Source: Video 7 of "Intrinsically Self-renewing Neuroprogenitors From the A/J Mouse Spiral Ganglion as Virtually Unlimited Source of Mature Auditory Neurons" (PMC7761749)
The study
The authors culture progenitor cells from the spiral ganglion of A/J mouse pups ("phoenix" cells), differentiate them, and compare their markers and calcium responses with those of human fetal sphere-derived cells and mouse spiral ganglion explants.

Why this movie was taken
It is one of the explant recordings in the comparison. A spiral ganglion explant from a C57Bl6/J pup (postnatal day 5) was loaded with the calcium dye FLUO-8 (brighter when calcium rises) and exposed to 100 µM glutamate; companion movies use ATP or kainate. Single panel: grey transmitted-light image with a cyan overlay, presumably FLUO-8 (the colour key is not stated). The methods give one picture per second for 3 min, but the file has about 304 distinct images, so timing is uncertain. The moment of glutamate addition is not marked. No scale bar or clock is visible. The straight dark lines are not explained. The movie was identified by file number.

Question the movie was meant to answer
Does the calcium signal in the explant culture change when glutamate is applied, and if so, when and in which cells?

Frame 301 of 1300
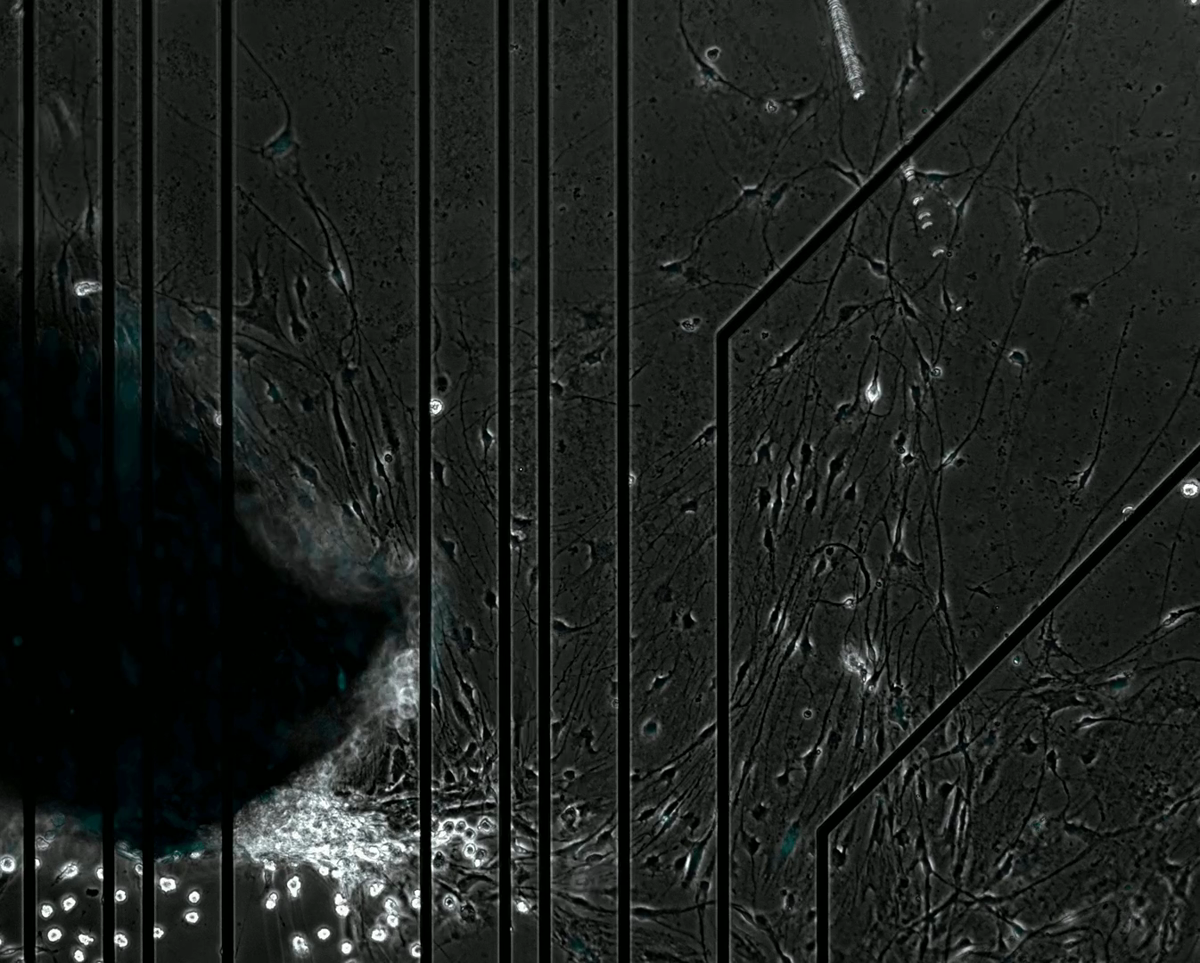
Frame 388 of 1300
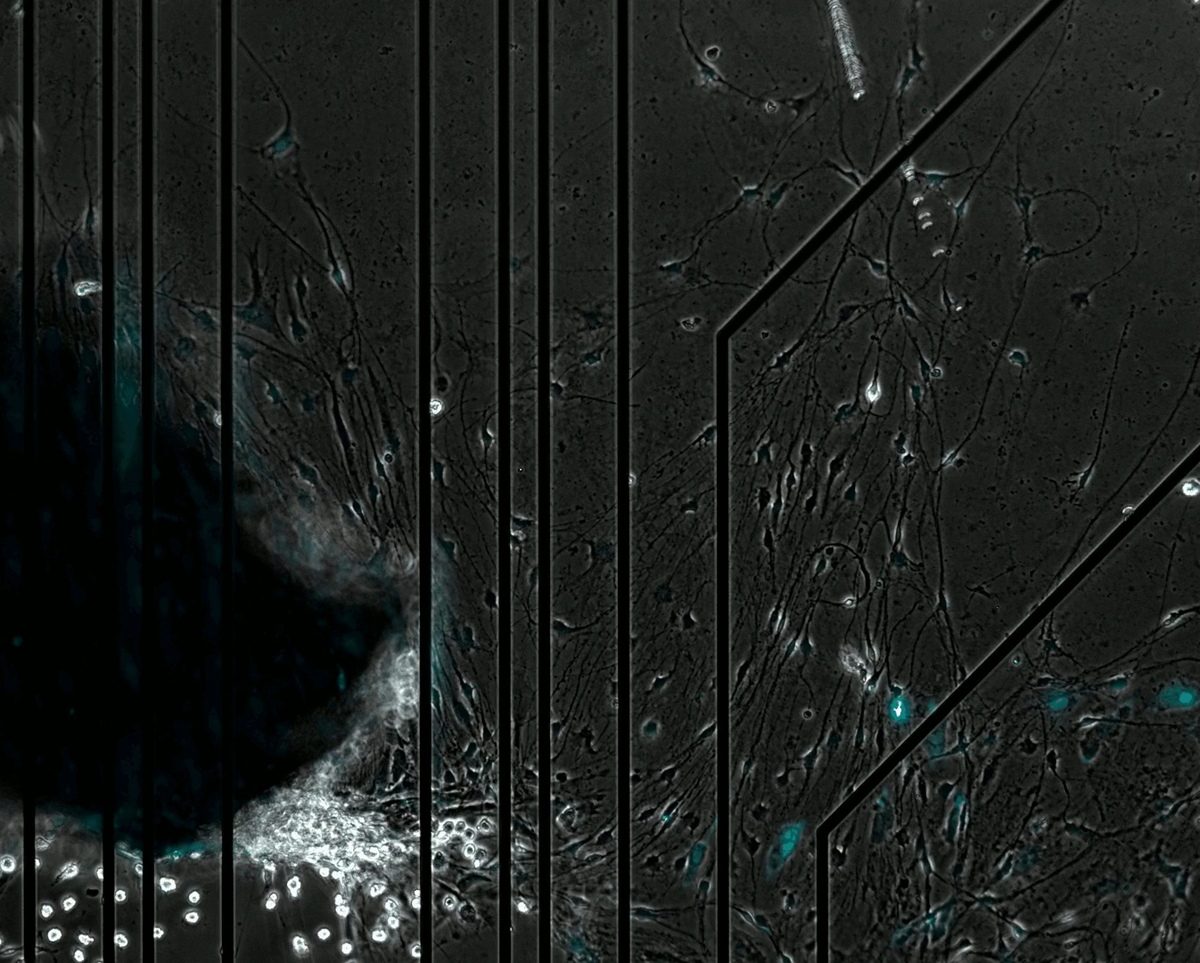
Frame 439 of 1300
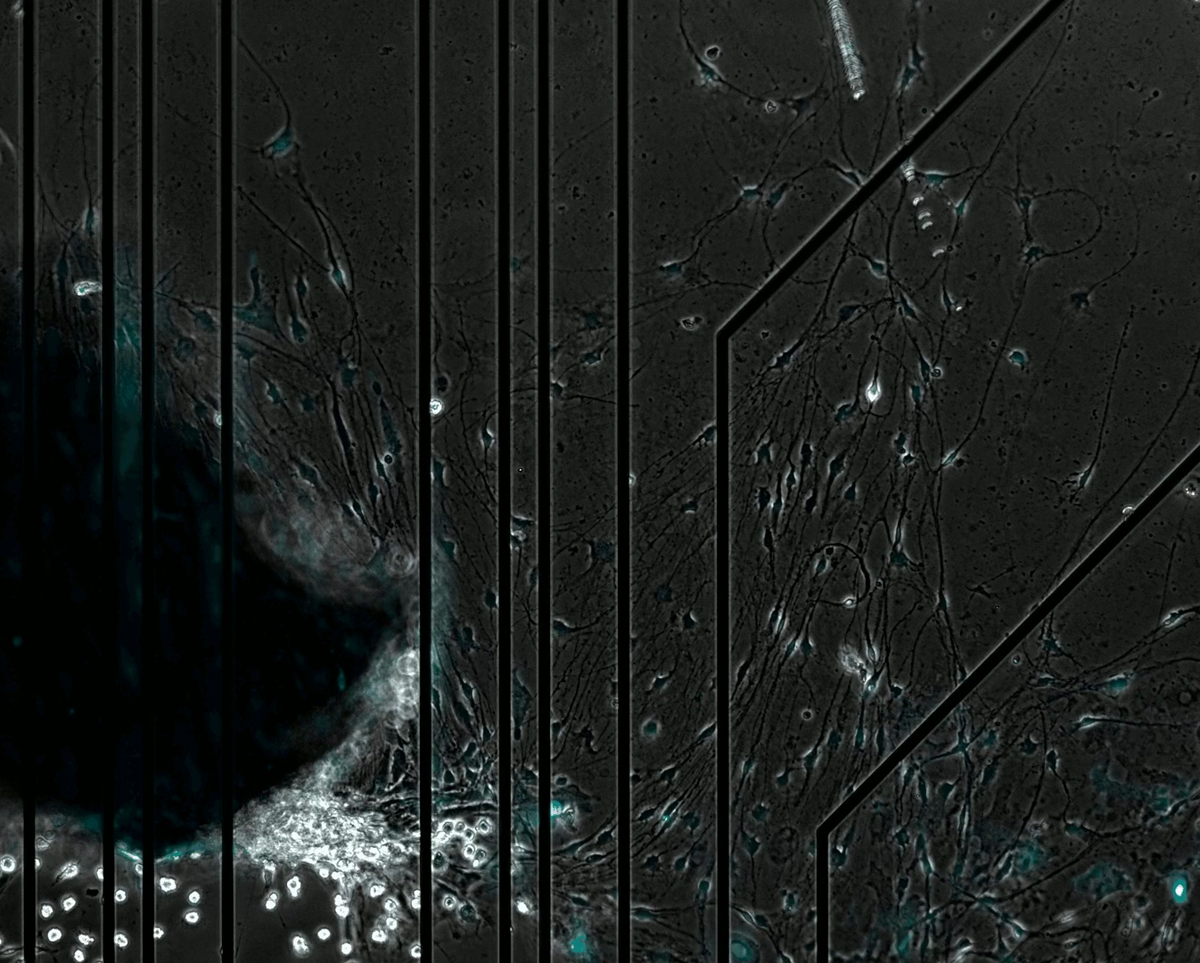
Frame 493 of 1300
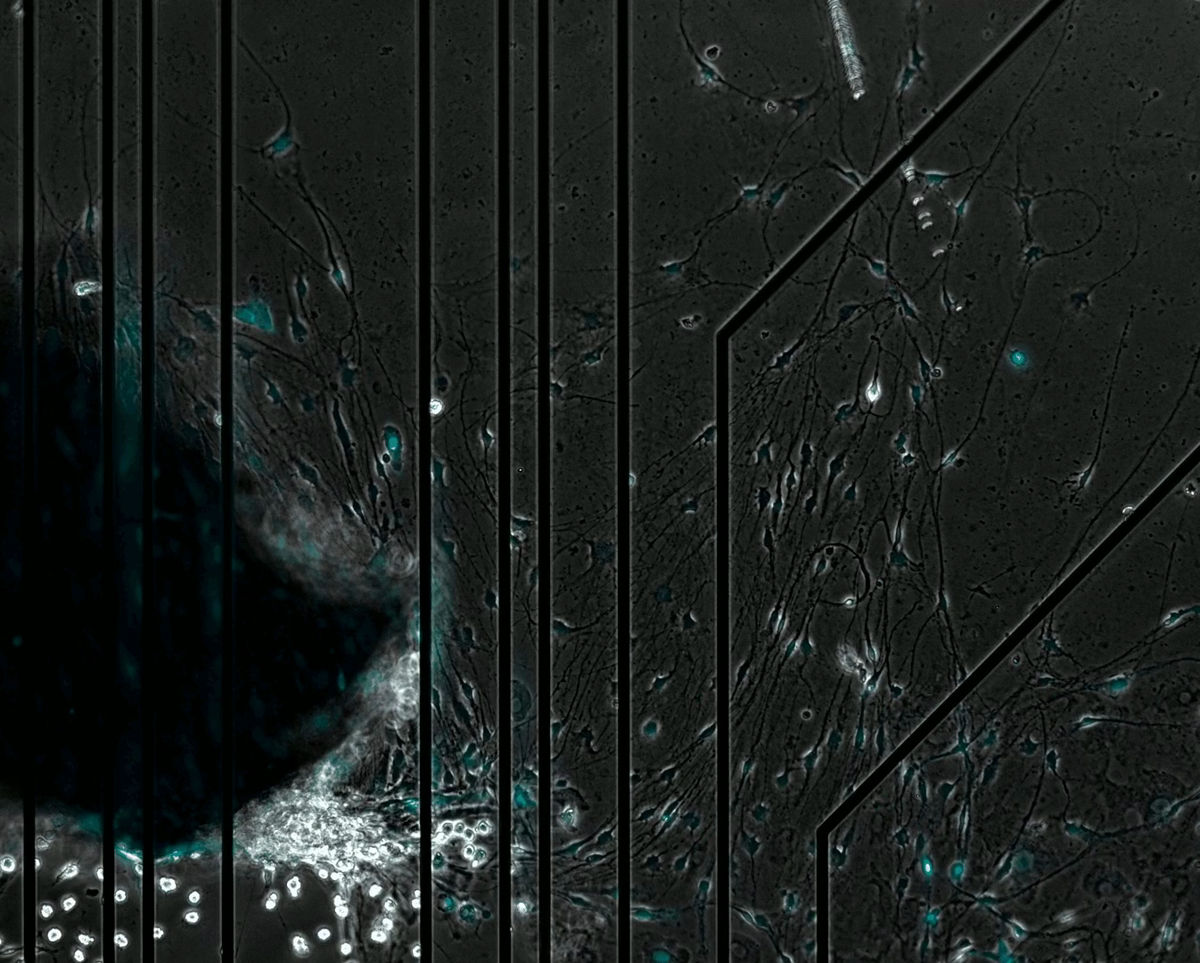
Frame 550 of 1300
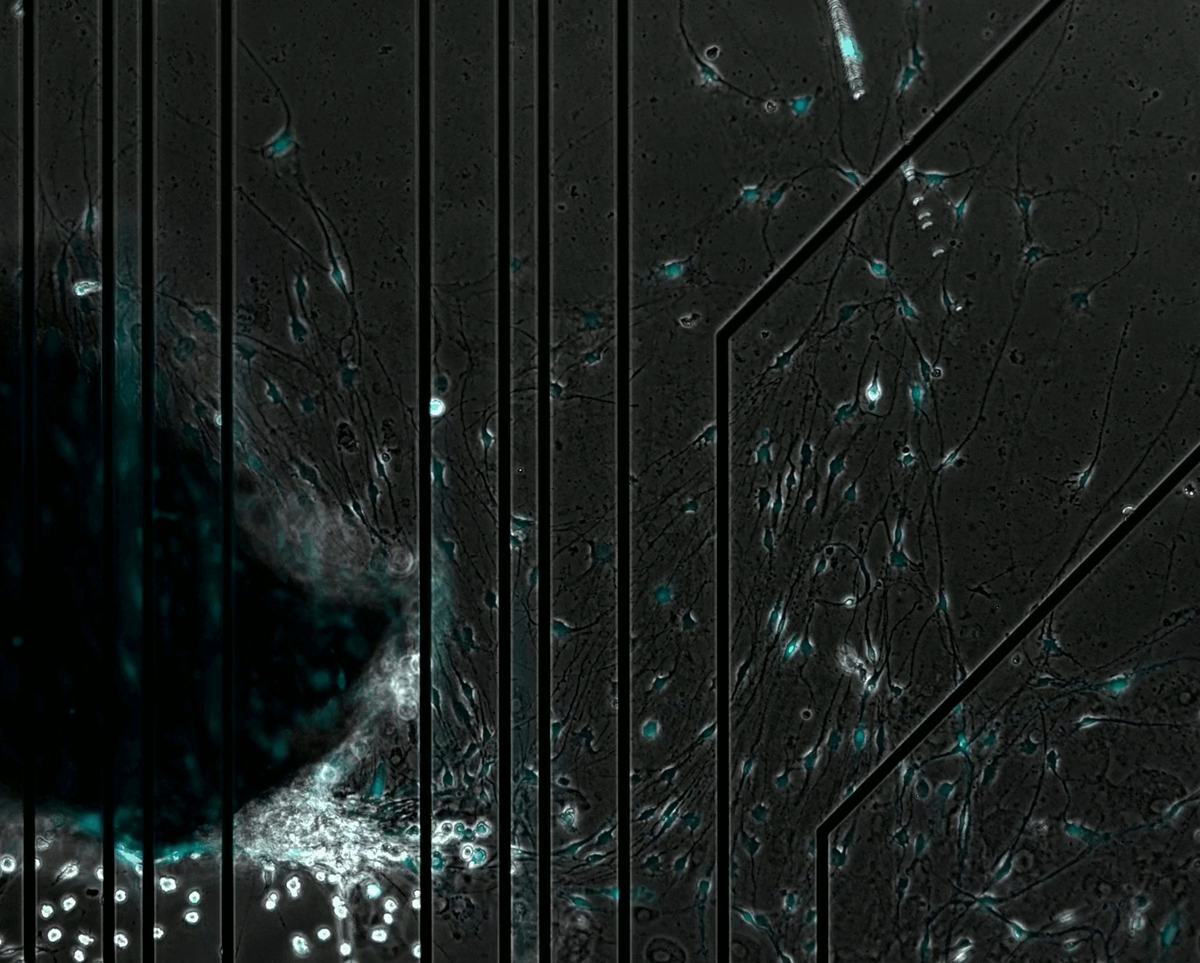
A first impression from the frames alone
A shared slow rise is followed by an unsynchronised surge, then rounding or swelling, dye loss and collapse. From 301 nearly all outgrowth cells gain presumed FLUO-8 signal gradually. Individual cells then jump abruptly and most lose dye in place. By the note counts, about 111 of 202 measured sites were lost. The compact central cell shows the full order within one cell between 1107 and 1300. Cortical neurons in glutamate show similar delayed calcium deregulation, but here spindle-shaped and flat cells, probably glia or fibroblasts, do it too. That is unexpected for neuron-selective excitotoxicity. The background asks only whether calcium changes and does not mention cell death.

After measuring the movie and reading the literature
Many cells shown responding to glutamate collapse
In one movie presented as a glutamate calcium response, 129 of 228 brightening sites in the outgrowth of a mouse ear-nerve explant later lost their dye, and across the field 88 of 149 dye-losing sites also collapsed in the ordinary light image, which looks like rapid cell death of untested cause.

The tests that would settle the cause (vehicle, blockers, integrity dye, low light, cell markers) cannot be run on these files. What follows is one movie.

The explant is meant to answer glutamate with a calcium signal, and it does. Cyan is flat to about frame 300, then climbs, and 279 of 376 detected rising sites begin in the next two 50-frame blocks. Sites then surge at different times. Of the outgrowth sites, 129 of 228 lose their dye; on the explant side 39 of 148 do. Over the whole field most rising sites keep it.

Dye loss comes with structural change. Aligned on loss, median phase texture falls from 0.90 to 0.63 in the same block and settles near 0.54, while kept cells stay above 0.9. By a strict threshold, 88 of 149 dye-losing sites collapse. Enlarged examples leave nuclear ghosts or fragments in place. For these cells membrane failure is the best reading; for the other 61 it is open.

Parts of the first reading need narrowing. The file refreshes mainly every 50 frames and 164 of 168 losses fall at refreshes, so steps are no sharper than a block. The surge survives (54% of peak in one block in lost cells, 21% in kept). Rounding or swelling is real in examples but weak in the group. Timing is somewhat alike among neighbours. Cell types were not counted; calling them glia or fibroblasts is a guess.

The collapse was not found in five other movies (0 of 242 and 0 of 246 dye-losing sites in the two ATP movies). The other three had few dye-losing sites, and a different overlay may hide collapse, so absence is moderate evidence. The kainate explant barely lit up at all.

The cause is open. A calcium surge of this order is known in glutamate-treated cortical neurons, over tens of minutes. Here the empty field dims by 12-13% as the rise begins, probably marking the addition, and this dish alone carries straight tracks resembling electrode leads. I lean to an unselective insult to this dish, with glutamate and light damage as live rivals.

The paper reports the rise as a glutamatergic transient; I found no mention of loss. Figure 7L appears, by eye, to be a late image of this movie, with ghosts beside bright survivors. The practical point: this single recording is weak evidence for a physiological glutamate response in explants. Calcium overload followed by necrosis is itself well known.

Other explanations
1) Glutamate excitotoxicity with delayed calcium deregulation, in neurons, glia or both: about 25%. For: same order as in cortical neurons (PMC9313431); onset follows the likely addition. Against: phoenix and human glutamate movies show no collapse; the kainate explant shows no response (weak, 16 sites). Cell identity is unknown. 2) Phototoxicity of dye-loaded cells as sole cause: about 15%. For: light can raise calcium and damage membranes (discussion of PMC11567556); only dye-loaded cells can be scored. Against: flat 300-frame baseline; onset coincides with the optical shift. 3) Detachment or calcium recovery: possible for the 61 of 149 dye-losing sites above the collapse threshold; unlikely for the 88 below it. 4) Codec, focus or bleaching: under 5% for the losses (neighbours brighten meanwhile), but the codec sets the apparent step times, and optics explain part of the early texture fall.

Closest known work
Nearest: PMC9313431 (opened): rat cortical neurons in 100 µM glutamate, stochastic delayed calcium deregulation, e.g. about 30 min after addition and in most cells within 2 h, suppression tested with receptor blockers for the protease rate. Same: early rise, asynchronous surge. Different: cell type; no phase collapse with dye loss in the passages read. PMC5121579 (opened): spiral ganglion neurons, 2 mM glutamate for 10 min, apoptosis and necrosis at 24 h, no live calcium. PMC13162952 (opened): review; cultures mix neurons, Schwann cells, satellite glia and fibroblasts; cites glutamate-induced apoptosis in spiral ganglion explants (Steinbach and Lutz 2007, not opened). PMC11567556 (opened): phototoxicity in organoids. PMC10657445 (abstract listing only): swelling and membrane permeabilisation in necrosis. What is left as new: only that this published recording, offered as a calcium response, contains dye loss at 129 of 228 outgrowth sites and collapse at 88 of 149 lost sites.

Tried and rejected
Field-wide bleaching or focus loss as the cause of losses (kept sites brighten). A travelling front (no x or y trend, though neighbours are modestly alike). Literal reading of jump times (tied to 50-frame refreshes). Universal rounding. Peak brightness as predictor of loss. Universal collapse of dye-losing sites (88 of 149 only). The round phase-bright cells at lower left mostly stay intact to the end, with a few turning to ghosts (viewed, not counted). Checks failed and were rerun as 20 and 21. Searches 23, 30, 36, 37 surfaced no report of rapid calcium-overload lysis in spiral ganglion outgrowth; this is a limited search.

